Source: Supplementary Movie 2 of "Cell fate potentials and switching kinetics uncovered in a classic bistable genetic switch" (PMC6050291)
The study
The authors built a reporter system in live E. coli to count newly made molecules of two transcription factors, CI and Cro, in the same cell. Both use the same yellow fluorescent protein, Venus, joined to one of two localization tags, Tsr (a membrane protein) or LacI (a DNA-binding protein). A constitutively expressed enzyme, UBP1, cuts the tagged Venus from CI or Cro during translation, giving one reporter per protein made.

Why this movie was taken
It is a control. Strain XF002 expresses only Tsr-Venus-Ub-CI; there is no LacI-tagged reporter. Yellow is Venus fluorescence, overlaid on a grey transmitted-light image in which cells are dark. Cells grow as a colony on an agarose pad. Imaging was as for the main time-lapse movies: one frame every 5 min, with Venus bleached after each detection, so spots should be molecules that became fluorescent since the previous frame. Single panel; printed clock 0 to 200 min; scale bar 3 µm.

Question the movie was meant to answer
Where in the cells do the Tsr-Venus spots appear, and how does their signal vary over time as the colony grows?

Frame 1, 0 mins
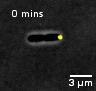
This single E. coli cell is reporting its production of CI, the lambda repressor, through a membrane-anchored fluorescent tag. In phage lambda, CI and Cro repress each other's promoters, and CI also regulates its own; low, bursty synthesis can therefore matter to which state the switch holds. Here each CI chain is made as Tsr-Venus-Ub-CI. UBP1 cuts after ubiquitin during translation, freeing CI to act in the cytoplasm while Tsr carries Venus into the inner membrane. Tsr is a serine chemoreceptor that, in other work, clusters with its partners at cell poles, and anchoring slows Venus enough to be seen as a spot. With no LacI-tagged reporter present, the control asks whether Tsr-Venus stays at the poles, and how synthesis fluctuates as the colony grows.

The cell is about 4.5 to 5 µm long with a slight waist near its middle, so it is probably preparing to divide. Venus forms one intense spot at one pole; the other pole and the cell body show no clear spot, as expected for clustered Tsr. The spot probably holds several molecules, but the display looks saturated, so I would not count them. Being the first detection, it may also include Venus accumulated before imaging rather than only five minutes of synthesis.

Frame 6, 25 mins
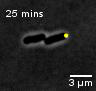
The cell has finished, or nearly finished, dividing while CI synthesis seems to have continued. The midcell waist deepens over the first 20 minutes, probably as the FtsZ-guided machinery builds septal wall inward. By 25 minutes the daughters have slipped out of line, suggesting that the wall joining them has largely been split. Combined length rises from about 4.7 to 6 µm, which corresponds to doubling in roughly an hour.

Tsr-Venus appears at the same outer pole in every five-minute frame. Its signal falls by about 30% over 20 minutes, as a pre-imaging store bleaching away would, but is back near its first level at 25, so newly matured Venus must be arriving too; the saturated display makes both changes approximate. The other half shows no spot throughout. While the halves still shared a membrane, new Tsr-Venus could probably diffuse and be captured by a larger receptor cluster at one pole; in other work the brighter, older pole refills first after bleaching (PMC5957405). Synthesis confined to one half is an alternative.

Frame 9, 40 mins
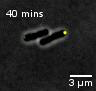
The daughters are now separate cells, each elongating while their new poles slide past one another until they overlap by about 1 µm. With the septal wall split, little holds the young poles end to end. Growth against the friction of the agarose, and adhesion between the cells, probably folds the pair side by side, the first step toward a compact microcolony. Combined length rises from about 6.2 to 7.2 µm, still fitting a doubling time of roughly an hour.

Tsr-Venus returns at the same old pole in every frame, but is smaller and paler by 40 minutes, suggesting fewer newly matured molecules; unbleached carry-over could still contribute. The sister shows no spot, although her membrane is now almost certainly separate. Capture by the neighbour's pole therefore no longer explains her darkness. She may be making little CI, or her poles may lack a mature receptor cluster, leaving Tsr-Venus mobile and too spread out to see; in other work new poles hold Tsr loosely (PMC5957405). One pair cannot separate these.

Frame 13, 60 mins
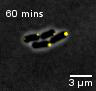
Both cells divide again, and CI production is now visible in both lineages. Midcell waists deepen by 50 minutes, and gaps separate four cells at 55. Combined length reaches nearly 9 µm, still close to an hourly doubling, yet this division follows the last by only about 30 minutes. Newborns are therefore shorter, about 2 to 2.6 µm instead of 3; the cells may be adjusting to growth on the pad.

The formerly dark sister shows faint Tsr-Venus at her old pole from 45 minutes, and a second faint signal where her young pole touches her neighbour. She is therefore making some CI, near the display threshold.

Tsr-Venus also appears at both new division sites, faintly in each gap at 55 minutes. By 60 it is a strong spot at the just-formed pole of the bright pole's sibling and a weaker one at a just-formed pole in the dim lineage. New poles can thus collect Tsr within minutes of forming; in other work most lasting polar clusters become visible during or after constriction (PMC6202326). Septum closure probably stops the sibling's Tsr-Venus reaching the bright pole, though touching poles leave ownership tentative.

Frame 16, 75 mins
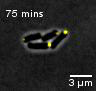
The four cells are elongating without dividing again. Combined length rises by about 1.5 µm to roughly 10.5 µm, still near an hourly doubling. The two brighter sisters now pivot at their shared young poles into a wide V, probably buckling as they lengthen against friction and their neighbours.

A narrow gap opens between them, and the strong Tsr-Venus lies flush against the newer sibling's end cap, supporting my tentative assignment. Her older pole stays dark, so pole age alone does not decide where new Tsr-Venus collects. She probably has a receptor cluster that nucleated as the septum closed, since clusters lying at midcell earlier usually drift away from the new pole (PMC6202326). Her signal shifts across the cap and pales at 70 minutes, then strengthens at 75, as bursty synthesis might produce, though focus or cell rolling could contribute.

The old bright pole keeps its spot throughout. In the dim lineage, weak polar signals fade and return, and one inner-pole spot is lost by 75 minutes, consistent with low, intermittent CI production.

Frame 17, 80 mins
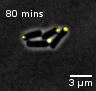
Both cells of the dim lineage now produce clear Tsr-Venus signals, so for the first time all four cells report CI output together. Their polar spots were faint at 75 minutes and are compact and much brighter at 80. If bleaching is complete, more Venus has matured in each over five minutes, probably from CI made several minutes earlier, since Venus takes time to become fluorescent. The cells separated about 25 minutes ago, longer than bacterial mRNA typically lasts, so a shared maternal transcript is unlikely; coincident bursts are possible, though better focus could also brighten both.

Each signal lies at the cell's older, outer pole, while their newest poles stay dark, as expected if established receptor clusters capture new Tsr. The brighter lineage keeps its two spots, but the newer sibling's has moved from mid-cap to the inner shoulder, probably through cell rolling or a different patch of receptors filling. Cells lengthen slightly, with no new division.

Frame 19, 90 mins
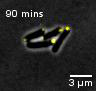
CI output now varies independently in the two dim-lineage sisters, so their brightening together at 80 minutes was probably coincidence rather than shared control. One sister gains Tsr-Venus at her newest pole at 85 minutes while keeping the spot at her old pole; by 90 both have nearly faded. Losing both together fits a burst ending better than Tsr moving between poles, and suggests that bleaching leaves little carry-over. Her sister does the reverse, becoming faint and diffuse at 85 and partly recovering at 90; a focus change shared by the whole field would not explain such opposite timing.

This newest pole already held a weaker spot at 60 minutes, just after it formed. Its return at 85 therefore more likely reflects a richer batch of new Tsr-Venus than the first building of a receptor cluster there. The brighter lineage retains strong spots at its same two poles.

All four cells lengthen by roughly 15% without dividing. One sister's growing pole appears to wedge beneath the other, tilting her away from the cell below.

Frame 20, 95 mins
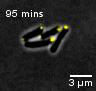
CI production partly recovers in the sister that had nearly faded. Tsr-Venus forms a small, compact spot at her newest pole, well above the surrounding halo, while her old pole keeps only a trace. One pole refilling without the other suggests a small new batch caught by the newest pole's receptor cluster. Her output is therefore low rather than off.

If bleaching is complete, the two strong poles of the brighter lineage have each gathered another batch of Tsr-Venus. The other dim-lineage sister's Tsr-Venus now spreads as an uneven arc around the old pole, as membrane receptors held in several patches across the cap could look, although a slight roll or focus change would do the same.

The cells are still elongating, together about 13 µm, in line with the hourly doubling. No waist is clear about 40 minutes after separation, already longer than the previous division interval, probably because these cells were born shorter and must grow more before dividing.

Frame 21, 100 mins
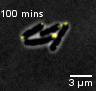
CI output shifts in opposite directions in the two dim-lineage sisters. The nearly silent one regains a clear Tsr-Venus spot at her old pole while the weak spot at her newest pole fades. With so few new molecules per interval, whichever receptor cluster happens to catch them could look favoured, so both poles probably still compete for new Tsr. Her sister's arc weakens into two faint patches on the same cap, suggesting fewer newly matured molecules.

In the brighter lineage neither pole gains. The original old pole loses roughly 40% of its signal, and the newer sibling's spot stays intense but slips slightly. Because the losses cluster at one end of the colony and the clear gain is at the other, a tilt of the colony relative to the focal plane could explain part of the pattern. A uniform focus drift would not, and lower synthesis in several cells remains possible.

The cells lengthen slightly without a clear waist. The newer sibling's bright pole now appears to press against her sister's side, as expected when growing cells run out of free space.

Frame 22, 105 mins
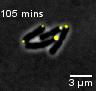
All four cells are again reporting CI at the same time, but this joint gain is probably part biology and part sharper focus. In the dim lineage, one sister now shows Tsr-Venus at both poles, with the newest one returning after fading at 100 minutes. Recovery there supports two receptor clusters that both capture new Tsr, with small batches deciding which looks favoured. Her sister's two faint patches are replaced by one compact, brighter spot on the same cap. Because spots throughout the colony also look rounder, the earlier arc and patches may have reflected focus more than separate receptor clusters, and I would not call this a shared burst.

The brighter lineage keeps its two poles, and the newer sibling's Tsr-Venus remains the strongest, so her lead in CI output persists. She lengthens slightly and curves where her bright pole meets her sister's side, probably because contact there resists her growth. No septum is clear in any cell.

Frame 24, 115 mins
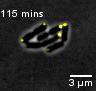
Two of the four cells divide, making six about 55 minutes after the last separations. That is close to the hourly growth doubling and supports the idea that short newborns needed longer before dividing. In the brighter lineage, the cell with the original old pole bends sharply at midcell by 110 minutes and her halves swing further apart by 115, as expected when a split septum yields under neighbours' pressure. In the dim lineage, the inner sister separates by 115 minutes. The other two cells show at most shallow waists, so division is losing synchrony.

The dim-lineage divider's old-pole Tsr-Venus strengthens, suggesting more new CI, and stays entirely with the daughter inheriting that pole. The other daughter is dark. The original old pole remains bright, while its newly separated sibling shows a faint signal at her older pole, perhaps her own first output, though too weak to be sure. The curved cell's spot pales for two frames until it is about as strong as the two poles beside it.

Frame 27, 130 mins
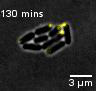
Division is now complete, or nearly so, in the two lagging cells, bringing the colony to eight cells from one founder. The outer dim-lineage cell pinches apart by about 125 minutes. The curved cell's waist deepens until her halves meet only at tapered ends by 130. Both divide some 10 to 15 minutes after the first pair, so synchrony keeps eroding, while combined length, about 19 µm, still fits an hourly doubling.

The outer cell's two polar Tsr-Venus signals now belong to separate daughters, each fed by her own CI synthesis. One fades to a trace; the other pales, then brightens at 130 minutes. The newest poles stay dark, as does the inner dark daughter.

The curved cell's spot strengthens again and passes to one daughter. The other inherits the older pole, which stayed dark even while their mother was bright, so that end probably lacks a receptor cluster able to hold Tsr. Beside the bright daughter, another cell's spot becomes a pale patch across its cap, probably from fewer new molecules, though tilting or focus could contribute. These crowded poles make ownership uncertain.

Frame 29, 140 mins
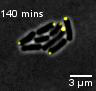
CI production is now visible in six of the eight cells, though sharper focus probably explains part of the gain, since blurred Tsr-Venus patches across the colony turn compact together by 135 minutes. That weakens my reading of the pale patch at 130 as fewer molecules. By 140 that cell has faded to a haze. The right-hand outer daughter's spot also loses about half its signal but stays compact, while the original old pole stays strong. Focus alone would blur them alike, so low batches in two cells are more likely.

The sibling of the original-old-pole cell keeps a compact spot at her older pole for two frames, supporting the tentative first output I noted at 115 minutes. With the earlier Venus bleached, this is probably her own synthesis. The outer dim-lineage daughter's trace also returns as a clear spot. Two daughters remain dark, and no newest pole shows signal.

All cells elongate, together by roughly 12%, still near an hourly doubling. The original-old-pole cell lengthens past her neighbours, separating the crowded poles and making spot ownership clearer.

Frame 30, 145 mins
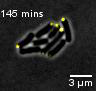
CI synthesis is switching on and off separately in neighbouring cells, with five of the eight now clearly reporting. The sibling of the original-old-pole cell loses her compact Tsr-Venus spot and keeps only a trace at her older pole, so the output I called probably her own seems to have been a short burst. Such a drop also suggests that bleaching leaves little Venus to carry over. Meanwhile the inner dim-lineage daughter that had nearly faded regains a clear spot at the same pole, making her low output at 140 minutes brief.

The outer dim-lineage daughters also diverge: one pole brightens strongly, the other pales. These opposite changes argue against uniform focus drift, though local tilting remains possible.

The original old pole and the curved cell's daughter stay strong, the two dark daughters stay dark, and no newest pole shows clear signal. The colony pivots slightly, with little lengthening and no new division.

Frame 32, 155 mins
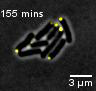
CI synthesis resumes in the sibling of the original-old-pole cell, and at the same place: her older pole goes from a trace of Tsr-Venus at 145 minutes to a diffuse patch at 150 and a compact spot at 155. If bleaching is complete, this is a fresh batch after only about ten minutes of low output. Her earlier signal was therefore probably one of repeated small bursts, although random sampling of low, steady synthesis could look similar.

The inner dim-lineage daughter pales at 150 and recovers at 155. Sharper focus may contribute, but her immediate neighbour, an outer dim-lineage daughter, fades to a trace over the same frame, so output probably still varies cell by cell. The other outer daughter drops and partly recovers.

The two persistently bright poles stay strong. The two dark daughters still show no clear spot, though a faint Venus haze lies in the gap between the inner one and the outer daughters, too weak to assign. The cells lengthen by roughly 10%, near an hourly doubling, pushing their neighbours outward without another division.

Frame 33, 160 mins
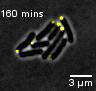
CI production may be visible for the first time in the dark daughter of the inner dim-lineage cell. A compact Tsr-Venus signal appears at her older pole, about 45 minutes after she separated. If bleaching is complete, this is a fresh batch, suggesting that she was below the detection threshold rather than permanently off, and that her pole can collect new Tsr. The spot sits in the narrow gap beside an outer dim-lineage daughter, so ownership is tentative.

The sibling of the original-old-pole cell does the reverse: her compact spot falls back to a pale haze, another short appearance that fits intermittent synthesis. The left-hand outer daughter and the inner bright daughter strengthen, while the other outer daughter's trace becomes clearer. The sibling's loss amid these gains argues against focus alone.

The original old pole and the curved cell's daughter stay strong; the latter's sister remains dark. The cells lengthen only slightly, with no division.

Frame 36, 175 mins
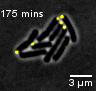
The colony prepares for another round of division while CI output keeps varying by cell. The outer dim-lineage daughters develop midcell waists by 175 minutes, about 50 minutes after separating, so septum building has probably begun. No cell separates, and combined length rises by roughly 15%, slightly below the earlier pace.

The right-hand outer daughter falls to a faint Tsr-Venus haze at 165, then shows strong compact spots at 170 and 175. Two rich batches after a poor one fit a synthesis burst, especially as the original old pole shrinks at 170 before recovering. The sibling of the original-old-pole cell stays near threshold.

The signal I assigned to the formerly dark inner daughter persists and about doubles by 175, supporting real synthesis nearby. At 170 it stretches into the gap beside her, so more than one source is possible. It also lies close to the left-hand outer daughter's waist, where receptor clusters are often found in other work (PMC2691949). A pale signal between the curved cell's daughters appears only at 165, too briefly to assign.

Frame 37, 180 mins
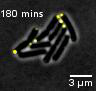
CI output seems to reach a new site in the dim lineage: a compact Tsr-Venus spot appears where the right-hand outer daughter's newest pole meets the inner daughter and the left-hand outer daughter's side. At 175 minutes only a pale patch lay in this gap. The right-hand daughter is the likelier owner, since her old pole is also strong; about 55 minutes after separation, her newest pole may now hold a receptor cluster that captures part of each batch. Her neighbours remain possible sources.

The inner daughter's signal weakens but stays at her end as she shifts. That modestly favours her as its source over the left-hand daughter's waist, the alternative I raised. The left-hand daughter keeps a strong old pole and shows a faint glow at her newest one, too weak to call.

In the crowded poles at the colony's other end, one spot shrinks while the rest stay strong, so focus alone is unlikely. Waists persist, but no cell separates.

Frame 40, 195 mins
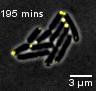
Both outer dim-lineage daughters have now divided, or nearly so, bringing the colony to about ten cells. Their midcell waists sharpen by 185 minutes, and by 195 the halves lie offset at each pinch, as expected when a septum splits under crowding. The interval, about 60 to 70 minutes, fits the roughly hourly growth doubling. The long cell beneath the crowded poles also pinches near its middle and is probably next.

In each pair, the strong old-pole Tsr-Venus stays with the half inheriting that pole. The spot in the gap between the dim-lineage cells nearly vanishes at 185 and 190, then returns at 195. If the right-hand half owns it, this supports a receptor cluster there, refilled by her own CI synthesis. The inner daughter's spot persists, but now also lies beside the left-hand cell's division site, so ownership stays open.

The four crowded poles stay bright in every frame, showing sustained output there. Weak signals at some outlying poles, including one appearing only at 195, are too faint or brief to call.

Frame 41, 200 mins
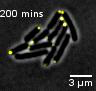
CI production is now visible in the short half-cell left by the left-hand outer daughter's division. The faint signal at her free pole at 195 minutes becomes a compact Tsr-Venus spot. No neighbour touches that pole, so ownership is clear, and with her septum probably closed the batch is likely her own. The pole formed about 75 minutes ago, supporting the idea that young poles gain receptor clusters with age.

The signal at the inner daughter's end falls to a haze while the adjacent gap spot strengthens. Separate fluctuations seem likely, though slight shifts could blend the two. At the crowded poles, the outer pair pale slightly but the other two stay intense. The brief spot on the outlying cell is gone.

The long cell's halves now look offset at the pinch, so she has divided or nearly so, making about eleven cells. Throughout the control, clear Tsr-Venus has collected mainly at poles, while its amount has varied by cell and interval.

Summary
Each CI chain in this strain is made with Tsr-Venus, which UBP1 cuts off during translation, so CI is freed while Venus enters the membrane. There, receptor clusters probably capture it at the poles. If bleaching is complete, each five-minute image samples newly matured Venus, lagging synthesis by the maturation time.

One founder became about eleven cells. It divided by about 25 minutes, giving four cells at about 55 and six at 115. Eight were present, or nearly so, at 130, and the next round was under way at 185–200. Combined length rose from about 4.7 to 35 µm, doubling roughly every 60–70 minutes, while synchrony eroded.

The founder's bright pole kept a signal throughout, varying in strength. Its sister lineage looked dark until faint spots appeared at 45 minutes, and all four cells were clear at 80. Afterwards output rose and fell separately in neighbours: one cell gained, lost and regained spots between 135 and 160 minutes. This fits intermittent synthesis, though sampling of a low, steady rate could look similar.

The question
The movie answers this partly. On location it is fairly clear: distinct Tsr-Venus spots lie mainly at poles at 0, 80, 115, 155 and 200 minutes. They favour older poles but sometimes appear at younger ones (60, 85, 95, 105). In the companion control with only the LacI tag, spots lie along the cell bodies as well, so polar placement follows the Tsr tag rather than CI. Spots in gaps between touching cells, as at 160–200, cannot be assigned securely to a pole or a future division site.

Over time, the founder's pole and the curved cell's newer pole stay mostly bright, while other poles switch between clear and faint within five to ten minutes (80–100, 140–160). Saturation, focus changes and one lineage prevent molecule counts or burst statistics. Without a LacI reporter in the same cells, this movie cannot show how well the two tags separate.

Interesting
First, a visible spot may need a mature receptor cluster as well as CI synthesis. The curved cell's older pole showed no clear spot even while her newer pole was bright, and the daughter inheriting that dark end showed none from 130 to 200 minutes. She may lack a cluster, leaving Tsr-Venus too dispersed to see, or make less CI. Lasting brightness could include carry-over, since old poles bleach more slowly in other work (PMC5957405). The difference is clear, the cause uncertain. Blocking translation, waiting for maturation, then bleaching and re-imaging would measure carry-over; co-labelling CheA would reveal clusters.

Second, young poles differ in when they first gain signal. At 60 minutes one just-formed pole in each lineage already held a spot, one strong and one weak, whereas another first became clear about 75 minutes after forming. In other work lasting polar clusters mostly nucleate during or after division (PMC6202326), so their timing may vary by pole. I am moderately unsure; tracking pole age with labelled receptors in many lineages would test it.

Third, the second division came about 30 minutes after the first, while later intervals were about 55–70. Short newborns may have needed longer to reach division size. This is plausible from one colony; measuring birth length, added length and interval across many founders would test it.

